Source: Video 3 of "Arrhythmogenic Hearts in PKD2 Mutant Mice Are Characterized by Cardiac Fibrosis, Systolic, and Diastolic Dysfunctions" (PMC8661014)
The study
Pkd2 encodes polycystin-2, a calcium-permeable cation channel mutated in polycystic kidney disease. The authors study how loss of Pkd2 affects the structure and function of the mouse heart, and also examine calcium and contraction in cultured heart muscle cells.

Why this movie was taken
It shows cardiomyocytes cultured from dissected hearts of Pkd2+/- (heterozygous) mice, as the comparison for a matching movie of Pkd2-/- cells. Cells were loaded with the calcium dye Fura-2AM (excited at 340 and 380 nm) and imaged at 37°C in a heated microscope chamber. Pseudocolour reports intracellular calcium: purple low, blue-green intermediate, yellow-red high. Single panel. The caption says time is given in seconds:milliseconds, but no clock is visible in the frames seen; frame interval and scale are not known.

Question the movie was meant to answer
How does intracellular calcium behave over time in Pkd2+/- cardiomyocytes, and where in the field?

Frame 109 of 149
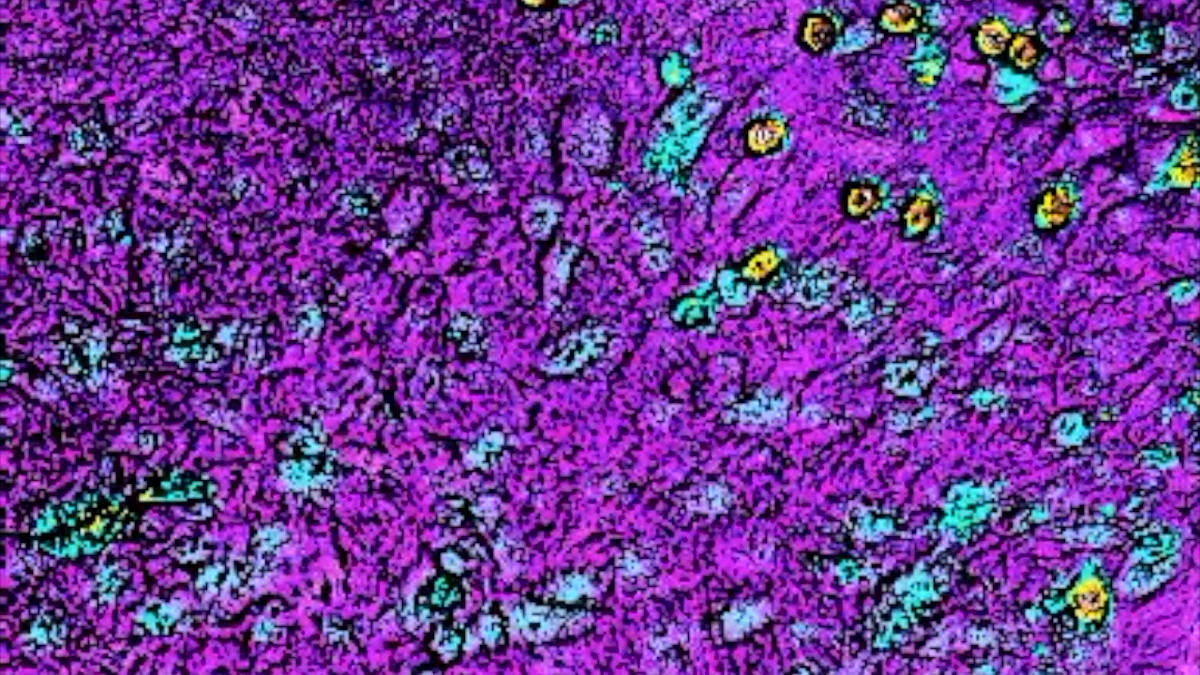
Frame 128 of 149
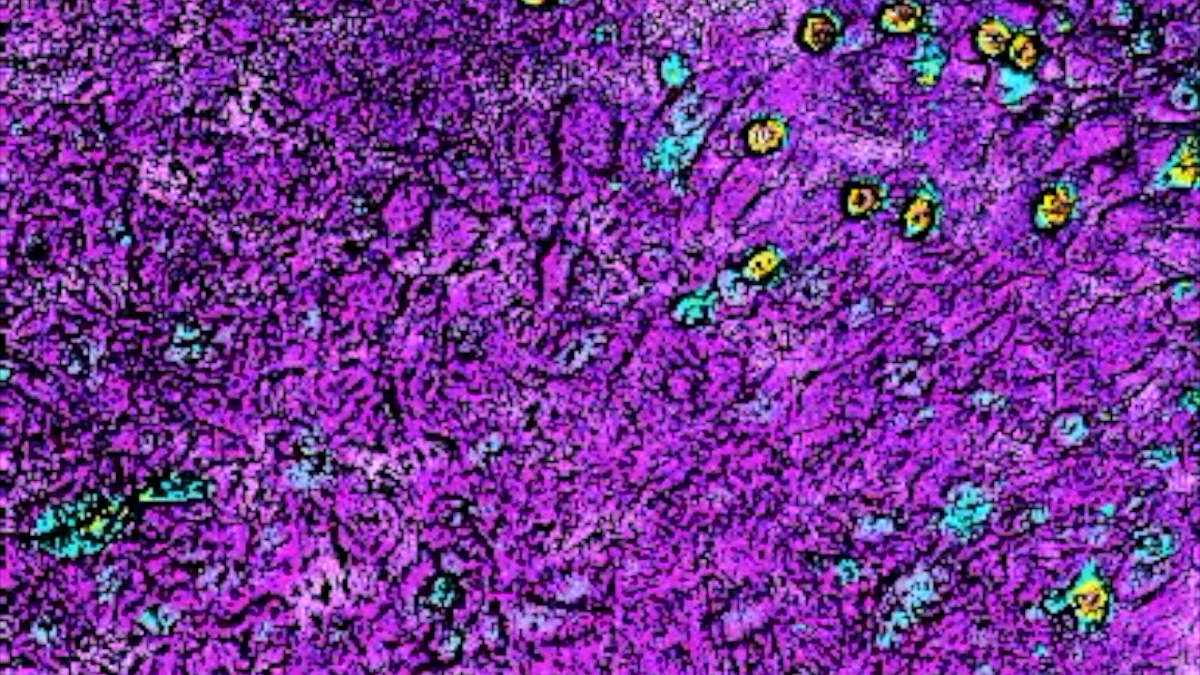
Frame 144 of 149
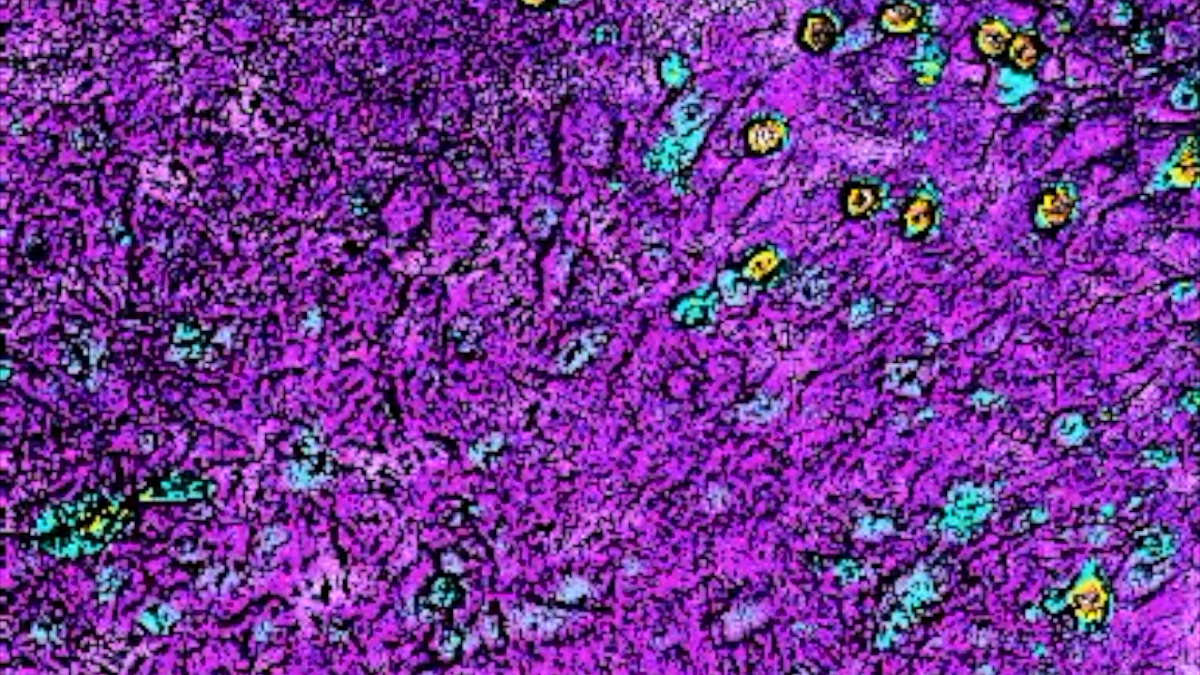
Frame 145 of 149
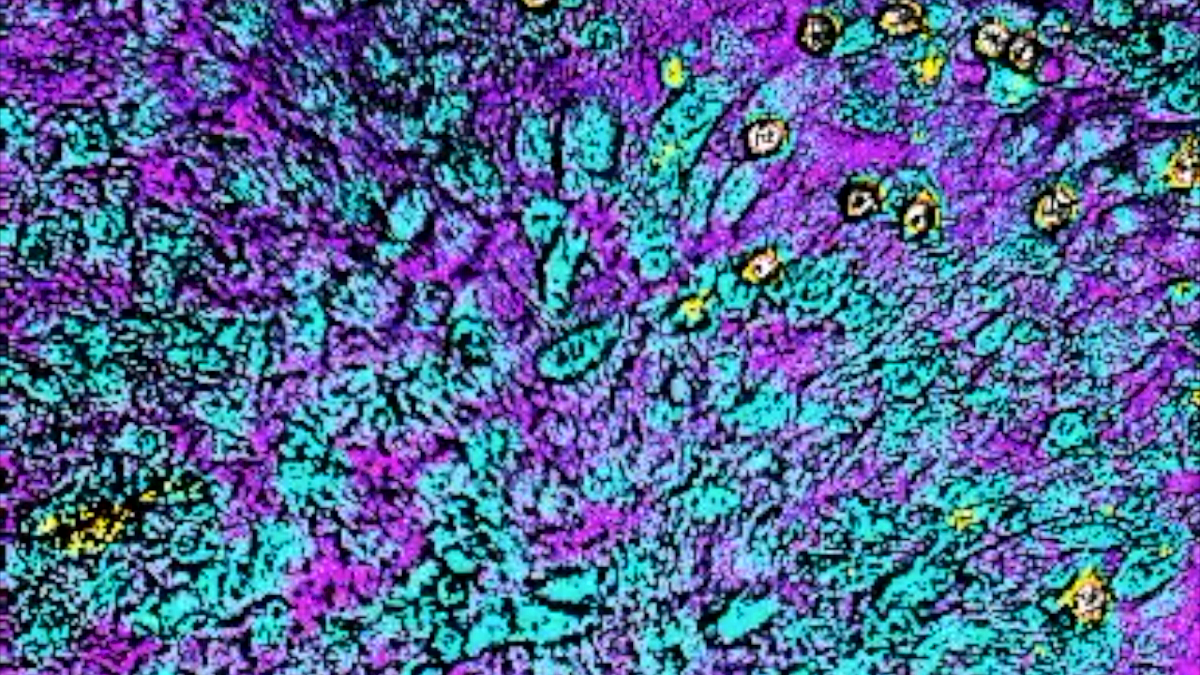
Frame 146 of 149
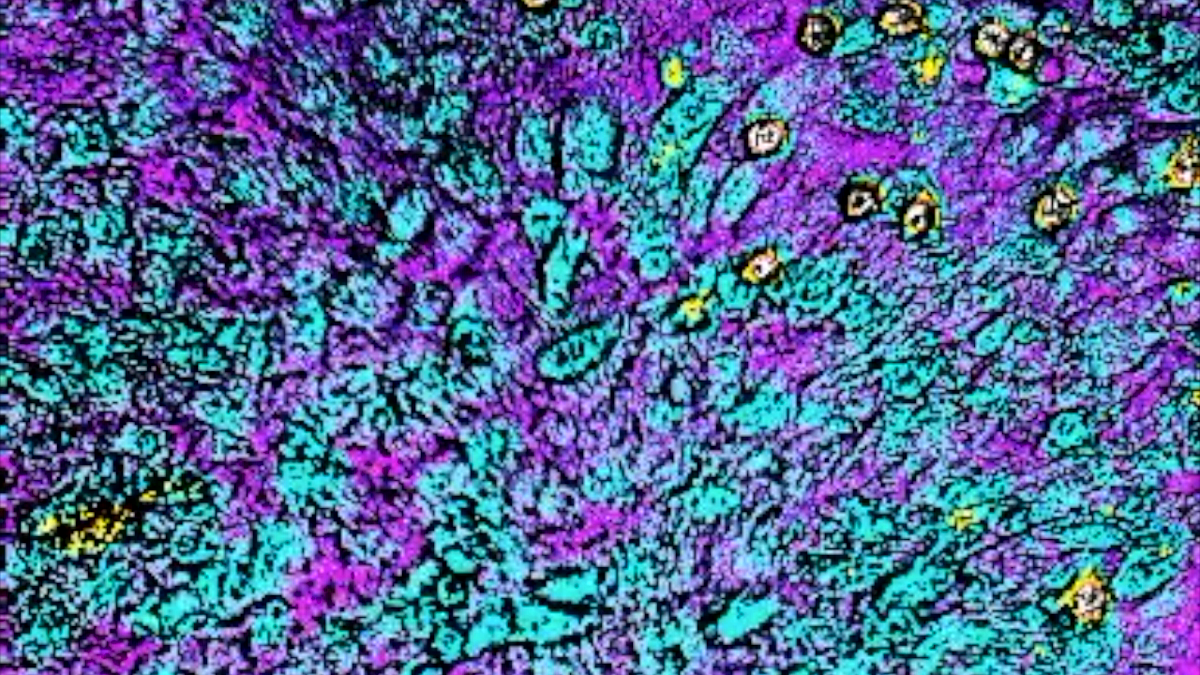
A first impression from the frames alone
Weak and strong calcium rises fall on every second ratio image. Seen: the same cells are raised at 109, lower by 117, raised at 121, lower at 128, raised at 133, lower at 141 and strongly raised at 145. With each ratio image held six frames, this is a strict up-down alternation over seven images, and the last large beat falls on its next 'up' image. The notes treated the weak rises and the fifth beat separately. Inference: either the layer keeps a two-image rhythm in which some cycles release too little calcium to shorten the cells, or a faster regular beat is sampled about every half or one and a half cycles, so images alternate between an earlier and a later tail until drift reaches an upstroke. The second reading would make both the seven-image pause and the weak beats sampling products. The earlier large onsets (four, five and four images apart) do not all fit a simple two-image rhythm.

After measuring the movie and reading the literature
Two faint calcium rises between heart-cell beats
In one sheet of cultured mouse heart cells imaged every 0.15 seconds, two faint calcium rises appeared in one pause between large beats without measurable shortening, but two rises cannot show a hidden regular rhythm.

A sheet of Pkd2+/- heart cells beats irregularly, and in one pause some cells brighten faintly on alternate images. Two tests go first because they limit the claim. Shuffled image order gives an equally long alternating run in 64% of trials, and no constant period fits significantly. A hidden two-image rhythm is therefore not supported. What happens between images cannot be tested with this file.

The movie has 25 ratio images. Supplement Figure 3a pictures six of them, frames 97-127 by time and eye, with even 0.151 s stamps. The listed up-down order from 109 to 145 is present, but 109 is the decay of one large beat and 145 is the next. That leaves two weak rises, at 121 and 133, in one pause of one culture. They are about 8-20% of a large step on an uncalibrated score.

Both exceed control. The most retentive blocks rise above unresponsive blocks by 5.9 and 9.5 units, against -1.0 and +0.3 in rest images. Part of the rise at 121 is field-wide, and a field-wide shift also occurs at image 73.

Neither rise shows shortening. Projected on the large-beat pattern, motion is -0.001 and -0.023, within rest noise, against 0.70-1.97 at 5 of 5 large-beat peaks. This also tests for missed beats: a residual shift of at least 4% remains one image after a recorded contraction in 4 of 4 cases here and 9 of 9 in the knockout movie, but not at 121 or 133. Full-size missed beats are therefore unlikely; smaller ones are not excluded.

The knockout movie does not repeat the finding. Its 9 alternate-image rises all come with contraction, the weak ones included. It does show that a sheet can beat about every 0.30 s, which sampling at 0.151 s barely resolves.

I favour two small calcium rises without measurable shortening in an irregularly beating culture (60%), then missed, probably reduced, beats (22%), then field-wide fluctuation (12%). Cause and genotype dependence are untested: there is one culture per genotype.

The source pictures the first rise without remark, and plots in another trace a run of lower peaks that are much larger than these. Irregular beating with pauses in murine cultures is known (PMC9541716), as are alternating calcium responses in other cultures (PMC3596315; PMC11666346). What remains new is small: two faint rises in one pause.

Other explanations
1. Beats that peak and relax between images, leaving tails: about 22%. For: Video 4 contracts and is nearly relaxed one image later; images at one calcium level look alike whatever their history (level-matched r 0.85-0.94 for the weak images). Against full-size hidden beats: in the image after a recorded contraction a residual shift of at least 4% remains in 4 of 4 cases here (37, 55, 91, 109: 0.06-0.73) and 9 of 9 in Video 4 (0.04-0.21), but 121 and 133 show none. Smaller hidden beats would fall below this limit and are not excluded.

2. Very fast regular beat aliased to two images: under 3%. Isolated beats decay over 0.3-0.45 s and would fuse; it does not give the flat opening.

3. Field-wide ratio or illumination shift only: about 12%. For: image 73 and the broad part of 121. Against: the retaining-cell excess at both rises.

4. Odd/even artefact of 340/380 pairing: under 3%. No alternation in the four rest images or in Video 4 frames 37-55.

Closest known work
Nearest: PMC9541716 (opened at passages). Spontaneous murine cardiomyocyte cultures with irregular intervals, runs of short intervals and long pauses. Same: irregular beating with pauses. Differs: electrical recording. Its introduction also cites sub-threshold calcium signals in sinoatrial-node cells. Left as new: only that two faint, field-spread rises without measured shortening occur in one pause of one Pkd2+/- culture.

PMC8661014 (source, opened): pictures the first of the two rises without comment.

PMC3596315 (opened at passages): alternating or irregular calcium responses in HL-1 cultures; differs in being paced, with LDL.

PMC11666346 (opened at passages): large/small calcium and contraction alternation in hiPSC cardiomyocytes under isoproterenol, also when spontaneous; differs in being sustained and contracting.

PMC4833351 (opened at passages): altered calcium-handling proteins in Pkd2+/- hearts; no alternation in the passages read.

PMC7720908 (abstract opening only): temporal aliasing in microscopy.

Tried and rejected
Constant-period folding and alternation-run test: nothing significant for this movie. For Video 4 a two-harmonic fit gave p=0.04 at a long period of about 9 images, uncorrected and not used. Spatial maps cannot separate tails from fresh weak rises. Mean hue and the red score disagree at the palest colours (Video 4 frame 55 rises in one and falls in the other), so neither is read as concentration. A first motion run failed on a software argument and was redone, then sharpened by projection on the large-beat pattern.

